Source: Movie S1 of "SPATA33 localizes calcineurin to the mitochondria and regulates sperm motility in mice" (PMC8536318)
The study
The authors searched for testis-enriched proteins carrying a calcineurin-binding motif (PxIxIT), made mutant mice for candidate genes with CRISPR/Cas9, and examined their sperm and male fertility. The sperm flagellum is divided into midpiece, principal piece and end piece; the midpiece carries a sheath of mitochondria.

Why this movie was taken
Tex43 is one of the candidates. This movie shows sperm from heterozygous males (label "Tex43 HET": one wild-type allele and one allele with a 4-base-pair frameshift deletion), the comparison for homozygous mutant sperm in the next movie. Sperm from the cauda epididymis were incubated in TYH medium and filmed 10 min after incubation on an Olympus BX-53 microscope with a high-speed camera. Single greyscale panel, sperm bright on a dark background; no fluorescent marker is mentioned. Filmed at 200 frames per second (5 ms per frame) and played at 20 frames per second (1/10 speed); 160 frames, 230 by 230 pixels. No scale bar or clock is visible in the frames supplied.

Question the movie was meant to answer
How do these sperm move, and how does each part of the flagellum, including the midpiece, behave during beating?

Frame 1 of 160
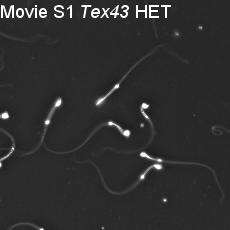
These are mouse sperm from the cauda epididymis, each a hook-shaped head driven by one long flagellum. Dynein motors slide the axoneme's microtubule doublets against each other, and this sliding becomes bends that normally travel toward the tail tip and push the cell forward. In the midpiece the axoneme is wrapped in mitochondria and stiffened by outer dense fibres, so it bends only if the motors overcome that stiffness. In other work, mouse sperm lacking sperm calcineurin have a rigid midpiece, which is why a possible calcineurin partner such as TEX43 is tested by watching this segment. These heterozygotes keep one wild-type allele and serve as the comparison.

Several flagella hold large, smooth curves, as expected of beating cells, though one frame cannot show movement. The thick midpiece scatters more light than the thin, faint principal piece. A bead at its far end in several sperm is probably the retained cytoplasmic droplet, common in cauda sperm. Midpiece shape differs between cells: it is nearly straight in the upper central sperm, bowed in the one below, and sharply curved behind the head in its neighbour. The midpiece can therefore take a bend, but only later frames can show whether these are phases of an active beat or fixed shapes.

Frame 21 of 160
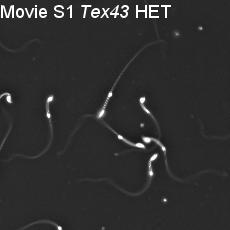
Dynein is actively bending the midpiece in these sperm, first one way and then the other, which settles the question from the first frame: the midpiece curves are phases of a beat, not fixed shapes. The interval covers about 100 ms. In the central sperm, a bend behind the head spreads along the midpiece toward the droplet and gives way to the opposite arch. That arch then crosses the droplet and travels about a midpiece length down the principal piece in some 25 ms, as a new bend forms near the head. The head-end shape returns after about 70 ms, or roughly 14 beats per second if no cycle was missed. By then the head has advanced about half a midpiece length.

A roll about the long axis could also invert a projected curve, but this flagellum carries opposite bends at the same moment, so the alternation is real. Motors on opposite sides of the axoneme therefore probably take turns driving the sliding, with enough force to overcome the stiffness of the dense fibres and mitochondrial sheath. The neighbouring cells also flex their midpieces, at different phases and probably different rates. The upper sperm shortens to little more than half its extended length for about 35 ms, probably because its head folds back beside the midpiece, with some tilt.

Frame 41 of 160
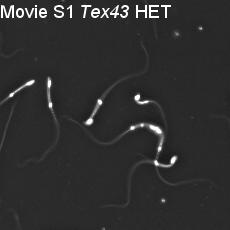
The dyneins in these midpieces build some bends gradually and release them quickly. In the upper sperm, the midpiece curls into a deep hook over about 50 ms, then straightens within about 15 ms. Its neighbour to the right does something similar, straightening in about 20 ms and then bending ever more tightly for at least 65 ms. Such strong curvature rules out a rigid midpiece in these heterozygous cells. The fast recovery probably combines opposing dyneins switching on with elastic recoil of the bent dense fibres. The lowest sperm of the cluster also reverses its midpiece within about 15 ms.

While the upper midpiece hooks, an older bend travels down its principal piece toward the tip, so the two segments act as one wave-propagating system. The sperm at the edge advances as its midpiece flexes, showing that this beating produces thrust. Two central sperm meet head to head and deflect, and their overlap cannot show whether they adhere.

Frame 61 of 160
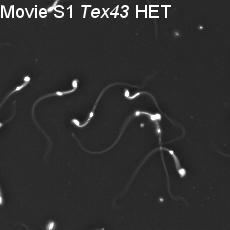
These flagella keep cycling their midpieces, but not every cell bends equally to both sides. The lowest sperm of the cluster alternates fastest: its midpiece hooks one way, arches the other way, hooks again and reverses again, with successive same-side hooks about 45 ms apart, or roughly 22 beats per second for that cycle. In the upper central sperm, the midpiece arches one way, straightens, takes the opposite arch about 65 ms later and then starts back, while a broad bend grows in the principal piece behind it. Its right-hand neighbour straightens within about 15 ms, then hooks again to the same side and keeps that sense for at least 65 ms, with no reverse bend visible. Probably one set of dyneins dominates there; calcium regulates such beat asymmetry in mouse sperm (PMC3854790).

The sperm on the left turns its head end through a large angle as its midpiece hooks, relaxes past straight and hooks again after about 50 to 55 ms.

The two head-to-head cells stay overlapped for the full 100 ms while their midpieces pivot. This makes weak adhesion more plausible, though mutual pushing could also hold them together.

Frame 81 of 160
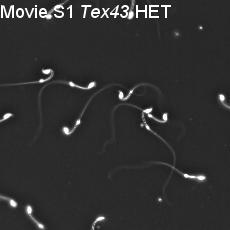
The two cells that met head to head slide past each other, so their contact was transient; this weakens the earlier idea of adhesion and favours mutual pushing. One cell's head hooks and advances while the other's shifts the opposite way, ending beside its partner's droplet, about a midpiece length behind that partner's head.

Several flagella beat asymmetrically in time as well as shape. The upper central sperm holds its midpiece hook for at least 35 ms, then straightens and bends the other way within about 30 ms before hooking again. Its right-hand neighbour repeats its one-sided cycle, straightening within about 20 ms and re-hooking to the same side. This recurrence strengthens the case for a dynein bias, though a reverse bend out of the focal plane would be missed.

In the lowest sperm of the cluster, the midpiece reverses from one curve to the opposite hook within about 35 ms and then straightens. The earlier bend meanwhile moves down its principal piece as the cell advances, linking midpiece bending to wave propagation and thrust.

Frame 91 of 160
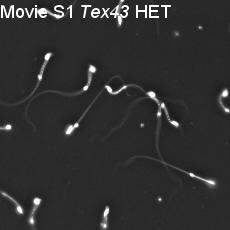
Midpiece bends again pass into the principal piece, supporting one dynein-driven wave shared by both segments. In the upper left sperm, the tight hook behind the head persists for about 15 ms and opens over the next 20 to 25 ms, as a broader bend of the same sense appears behind the droplet. Its neighbour's midpiece straightens, then swings sharply as a bend forms at the midpiece–principal piece junction.

The formerly overlapping pair keeps beating as the cells slide past each other; both midpieces reverse within about 25 ms, so the encounter does not stall their motors. The central sperm above them opens its hook, moves its head forward and curls again to the same side, fitting a one-sided bias.

The lowest sperm of the cluster advances with a nearly straight midpiece while its principal piece changes shape. Its haloed head and lengthening midpiece suggest tilt, which could hide bending, so this is not evidence of rigidity. Mouse sperm often tilt or roll about their long axis once per beat (PMC4354980), so such changes are expected.

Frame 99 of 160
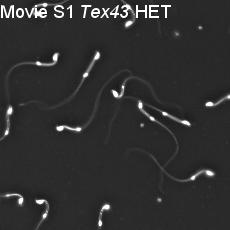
The midpiece in these sperm starts a bend, passes it to the principal piece and begins the opposite bend before the first has run out. In the upper left sperm, a bend behind the head reaches the droplet within about 15 ms, then moves roughly a midpiece length down the principal piece over the next 25 ms. As it leaves, a reverse hook forms at the head, so the opposing dyneins probably engage next to the neck while the earlier wave is still travelling.

Its neighbour hooks for about 15 ms and straightens within another 15 ms, with no matching bend appearing behind the droplet. That bend may have died out or turned out of plane.

The lowest sperm of the cluster arches its midpiece again within about 15 ms, so its straight shape was a phase or a tilt, not rigidity. The central sperm instead deepens its hook for the whole 40 ms, in line with a one-sided bias. The colliding pair's droplets move past each other and apart while both cells beat, arguing further against adhesion.

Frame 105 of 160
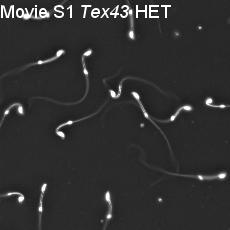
The central sperm's midpiece is holding its bend rather than cycling: the hook barely changes for 30 ms, after already deepening for 40 ms, while the faint principal piece still shifts shape. Distal dyneins therefore probably remain active while proximal sliding is biased to one side. Calcium could favour this, but neither calcium nor dynein activity is visible here.

The upper left sperm's right-hand neighbour shows the opposite case, alternating within one short interval. Its midpiece bows within about 10 ms, the bend passes the droplet into the principal piece, and by 25 to 30 ms a reverse hook forms at the neck.

The upper left sperm keeps its hook for about 20 ms, then opens it within 10 ms. The lowest cluster sperm tightens its arch and then straightens within 10 ms, again showing slow holding followed by rapid release. The formerly colliding pair both change bend, one midpiece straightening as the other arches.

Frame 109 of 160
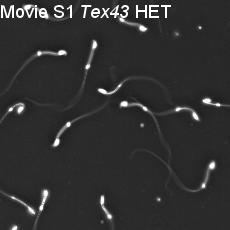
The central sperm's long-held hook was a prolonged phase of its beat, not an arrest: over these 20 ms the midpiece opens steadily into a shallow arc while the head swings outward. The bend has not yet reversed. Opposing dyneins and elastic recoil could both contribute, and its release is slower than in the sperm to its lower left, which holds its hook for about 10 ms and then largely opens it within another 10 ms. The left-edge sperm instead keeps its head folded back throughout.

The lowest cluster sperm shows how the two segments share the work. Its midpiece stays nearly straight but swings through a large angle as a deep bend grows in the principal piece just behind the droplet. Low midpiece curvature can therefore accompany strong bending farther back.

In the upper left sperm's neighbour, the neck bend spreads along the midpiece and fades to straight, while the older, opposite bend keeps moving down the principal piece. The formerly colliding pair both arch their midpieces, one from straight, the other deepening its existing curve.

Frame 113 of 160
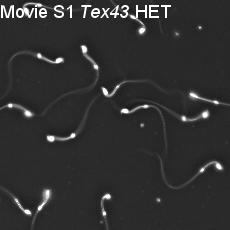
Several of these flagella reverse their midpiece bend within 20 ms, but the central sperm does not. It opened only to a shallow arc, and its midpiece now tightens again to the same side, with no reverse bend visible. The beat of this cell therefore continues around a bent average shape, supporting biased dynein activity over an arrest. Its long axis has also turned steadily one way, by about 100° in the last 500 ms; mouse sperm that beat asymmetrically without rolling swim in circles (PMC4354980), so the bias is probably steering it.

In both formerly colliding cells, the opposing dyneins now probably take over. One midpiece goes from arched to straight in about 10 ms and is oppositely arched 10 ms later. The other forms a reverse bend at the neck while its earlier arch passes behind the droplet. The sperm to the lower left of the central one also straightens and reverses.

The lowest cluster sperm rebuilds a deep midpiece arch from nearly straight while the opposite bend moves roughly a midpiece length down its principal piece. Its low midpiece curvature was thus a passing phase between alternating bends, again arguing against stiffness.

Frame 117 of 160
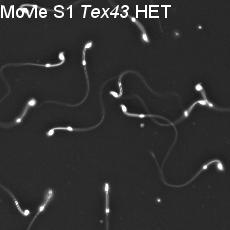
The flagella show both halves of the dynein cycle here. In the sperm to the lower left of the central one, the midpiece loses its curve within about 10 ms and takes the opposite arch by 20 ms, while its earlier bend moves into the principal piece. The upper left sperm's neighbour likewise builds a reverse hook at the neck as the older bend travels tailward. The upper left sperm itself is in a build-up phase, with its hook tightening throughout. The bottom sperm holds its hook for about 10 ms, then straightens in the next 10 ms.

The central sperm deepens its midpiece hook still further, yet an opposite bend sharpens just behind the droplet. Its bias may thus be confined to the midpiece; paired opposite bends also keep net microtubule sliding small.

The sperm near the left edge swings its almost straight midpiece through a large angle, so bending behind the droplet probably turns it. At the right, two cells newly cross, and overlap cannot show whether they touch.

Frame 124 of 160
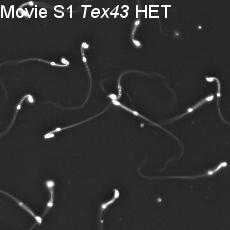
The midpieces stay the most strongly bending part of several flagella, and neck bends again tighten into full folds. In the upper left sperm and the one to the lower left of the central cell, the midpiece hooks until the head folds back alongside it, so the sheath and dense fibres tolerate very strong bending. The sperm near the left edge, nearly straight before, forms a hook over 35 ms, confirming that its straightness was a phase.

The central sperm keeps its midpiece hook throughout, while the bend behind it travels down the principal piece toward the tip. Distal dyneins therefore probably go on propagating waves despite the proximal bias. The lower right sperm loses its arch within about 20 ms as its deep tail bend moves tipward, then starts a shallow opposite curve.

The crossing pair at the right separates: one cell hooks, while the other holds its arch and straightens within about 10 ms, so the overlap left no lasting attachment. The sperm below the central cell straightens, bringing its head against or across the central head.

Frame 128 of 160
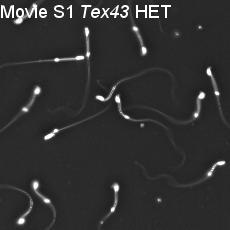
Several flagella now release tight midpiece hooks, again faster than they built them. In the upper left sperm, the folded-back head swings forward and the midpiece is almost straight within about 10 ms. The outermost cell of the right-hand pair holds its hook for at least 10 ms, then opens it within the next 10 ms. Stored elastic energy in the dense fibres probably adds to opposing dynein force, but the frames cannot separate the two.

Other cells meanwhile build bends: the sperm below the central one goes from straight to arched in about 10 ms, so the cells are not beating in step. Its head comes clear of the central head, arguing against adhesion.

The central sperm's midpiece opens partly but keeps its one-sided curve, while the opposite bend behind it broadens and moves tipward, still fitting a proximal bias. The sperm to its lower left holds its folded shape throughout, about 40 ms since the fold formed; tilt may exaggerate this fold, and the hold is still too short to call it arrest.

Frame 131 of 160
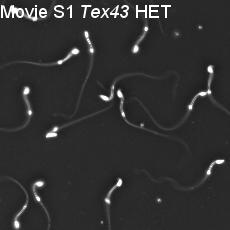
Opposing dyneins appear to take over quickly in several midpieces within these 15 ms. The bottom sperm changes from one curve to the opposite one. The left-edge sperm passes its curve behind the droplet, where it becomes a deep principal-piece bend, and a weak reverse bend starts in the midpiece. The sperm below the central one hands over its bend in the same way, its midpiece loosening as the curve shifts behind the droplet. The upper left sperm continues its release past straight, and its head swings clear of its neighbour's droplet.

The central sperm tightens its hook again without reversing, and an opposite bend sharpens near the end of its midpiece, so proximal bias still fits. The folded sperm to its lower left has now kept its fold for about 50 ms, while most neighbours have moved on; this is either a long one-sided phase or tilt. At the right, the inner cell hooks its head toward the outer cell's droplet, where overlap cannot prove contact.

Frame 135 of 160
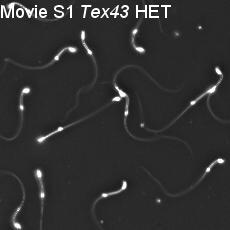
The folded sperm to the lower left of the central cell was in a long one-sided phase, not arrest. After holding its fold for about 50 ms, its midpiece opens almost straight within about 10 ms and stays straight for the rest of the interval. Opposing dyneins and elastic recoil probably combine in this quick release, though tilt may still exaggerate the change.

Elsewhere, motors near the neck start new bends while older ones travel on. The left-edge sperm hooks its neck as the opposite curve moves down its principal piece, and the upper left sperm does the same. The uppermost sperm takes its midpiece from shallow to deeply hooked in about 15 ms, so bends can also build quickly.

The central sperm keeps its tight, one-sided hook while its midpiece swings across the neighbouring head and the principal-piece bend behind it deepens. At the right, the outer cell hooks as the inner one straightens across its droplet; both still beat despite their overlap.

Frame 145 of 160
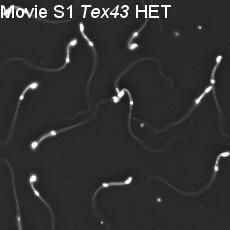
Dyneins take several midpieces through a complete alternating cycle here. The bottom sperm deepens its hook within about 10 ms, straightens by 25 ms, takes the opposite arch by 35 ms and is hooking to the original side again by 50 ms. That is about 20 beats per second, close to the fastest cycle seen in the lowest cluster sperm and faster than the 14 estimated for another cell, so rates probably differ between cells.

The sperm to the central cell's lower left shows the handover. As its earlier bend moves down the principal piece, a reverse hook forms at the neck, spreads to the droplet and is replaced by the opposite arch. The long fold seen earlier therefore did not prevent alternation.

The central sperm keeps its one-sided hook for all 50 ms while its principal piece keeps changing shape. Its head stays against or across its neighbour's, so mechanical hindrance is now an alternative to dynein bias. The topmost central sperm deepens its hook throughout, whereas the outer right-hand cell holds its hook for about 25 ms and then nearly straightens.

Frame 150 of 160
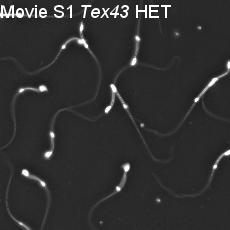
Both overlapping central sperm release their tight midpiece hooks, mostly within the last 15 ms, so the long one-sided phase was neither a permanent arrest nor a rigid midpiece. The heads part as the midpieces extend, arguing against lasting adhesion. Because unfolding and separation coincide, these frames cannot tell whether opposing dyneins ended a biased phase or one cell stopped obstructing the other; elastic recoil probably helped in either case. One head still overlaps its neighbour's droplet region.

The sperm to their lower left again passes its midpiece arch into the principal piece, straightens within about 10 ms and starts a reverse neck bend by 20 to 25 ms. In the bottom sperm, the neck bend first spreads along the midpiece, then loosens within the final 5 to 10 ms. The lower left sperm reverses its curve completely over the interval.

The topmost central sperm holds its deep hook for about 10 ms, then straightens in the next 10 ms, repeating the slow-hold, fast-release pattern.

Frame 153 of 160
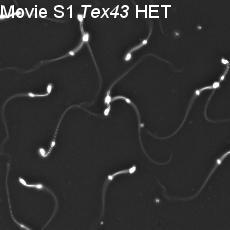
Opposing dyneins appear to take over in several cells within these 15 ms. The upper left and bottom sperm both pass from one midpiece arch through nearly straight to the opposite arch. The lower left sperm loses its arch and starts a reverse bend at the neck, while its earlier curve broadens behind the droplet.

The sperm to the lower left of the central pair is in the building phase: its neck bend tightens steadily into a hook while an opposite bend occupies its principal piece. The left-edge sperm also hooks its neck from nearly straight, confirming that some bends build quickly.

In the central pair, the long-biased sperm straightens its midpiece as its principal-piece bend moves tipward, without a visible reverse bend. Its partner's midpiece arches again from straight, to the same side as before, carrying its head across the biased sperm's midpiece. The partner's renewed bending shows that it is still cycling, but the renewed overlap leaves mechanical hindrance possible.

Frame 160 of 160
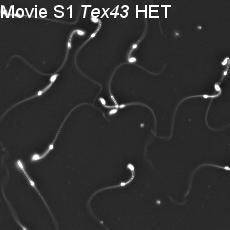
In the last 35 ms the opposing dyneins appear to take over again in several midpieces. The upper left sperm straightens its arch within about 20 ms and then forms a reverse hook at the neck, as the older bend passes the droplet and travels down the principal piece. The bottom sperm goes from a shallow arch through straight to a deep opposite hook.

In the central pair, the arched partner now reverses its midpiece while still crossing its neighbour, so overlap does not block reversal. The long-biased sperm instead hooks its neck from straight to its usual side, still with no reverse bend visible. That contrast under the same overlap favours a bias of its own beat over hindrance alone, though a reverse bend out of the focal plane would be missed.

The left-edge sperm holds its hook for about 25 ms and opens it within 10 ms, repeating slow hold and fast release. The topmost central sperm instead builds a hook in about 10 ms.

Over 0.8 s, these heterozygous sperm show flexible, actively bending midpieces, most visibly alternating. That is the baseline for judging the homozygous mutants.

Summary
Dynein motors in each flagellum slide microtubule doublets against one another, and the axoneme turns this sliding into bends that start near the neck, cross the mitochondria-wrapped midpiece and continue into the principal piece. Within the first 100 ms the midpiece curves were reversing and one arch could be followed past the droplet down the principal piece, so they were phases of an active, travelling beat. Through the movie, midpieces arched, straightened and mostly took the opposite arch, with many reversals completed in 15–35 ms and reverse bends forming at the neck while older bends travelled on. Cells beat out of step, at roughly 14 to 22 beats per second in the cycles that could be timed, and many advanced. Two cells met head to head at about 100–120 ms, stayed overlapped to about 300 ms, then slid past each other, their droplets passing near 475 ms. One central sperm hooked to one side throughout, opening and re-hooking several times, opened near 745 ms and was hooking to the same side again at the end. Its partner in the final overlap reversed.

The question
The movie answers clearly for the midpiece: in these heterozygous sperm it is flexible, bends strongly and usually alternates. Frames 1–21 establish active reversal and the first clear handover to the principal piece, frames 91–113 show more bends passing on, and frames 87–92 and 117–135 show folding of the head back beside the midpiece and its release. Low curvature in single frames was a passing phase where cells could be followed. The principal piece carries bends tipward, but it is faint and often crosses other tails; the end piece cannot be judged. Swimming is answered partly, since cells advance but there is no scale bar and tilt or rolling distorts shape. The movie alone cannot show what TEX43 does, because no homozygous mutant or wild-type sperm appear here. In other work TEX43 has been modelled inside the sperm doublet microtubules (PMC10663601).

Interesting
1. Several midpieces hold or build a hook, then open it within 10–20 ms. Elastic recoil of the dense fibres could be aiding opposing dyneins. The pattern is fairly secure, although some hooks also built within 10–15 ms; the cause is a guess. Curvature tracking over many beats, in normal and high-viscosity medium, would test it, as would reactivating demembranated sperm at different ATP levels.

2. The central sperm's midpiece stayed one-sided while bends moved along its principal piece, and its long axis turned about 120° one way in 600 ms. Calcium-biased dynein activity without rolling is possible, since non-rolling mouse sperm with asymmetric beats swim in circles (PMC4354980). The bias began before its head overlapped another, but hindrance may have prolonged some hooks. My confidence is moderate to high in the behaviour and low in the cause. Calcium imaging of isolated sperm, with calcium varied and head orientation recorded, would separate these.

3. Most clearly seen sperm carry a bead at the midpiece end, probably a retained cytoplasmic droplet. It could alter local bending or reflect incomplete maturation, or be ordinary for cauda sperm. Identity is likely, effect unknown. Droplet counts in wild-type, heterozygous and mutant sperm, compared with curvature, would test it.

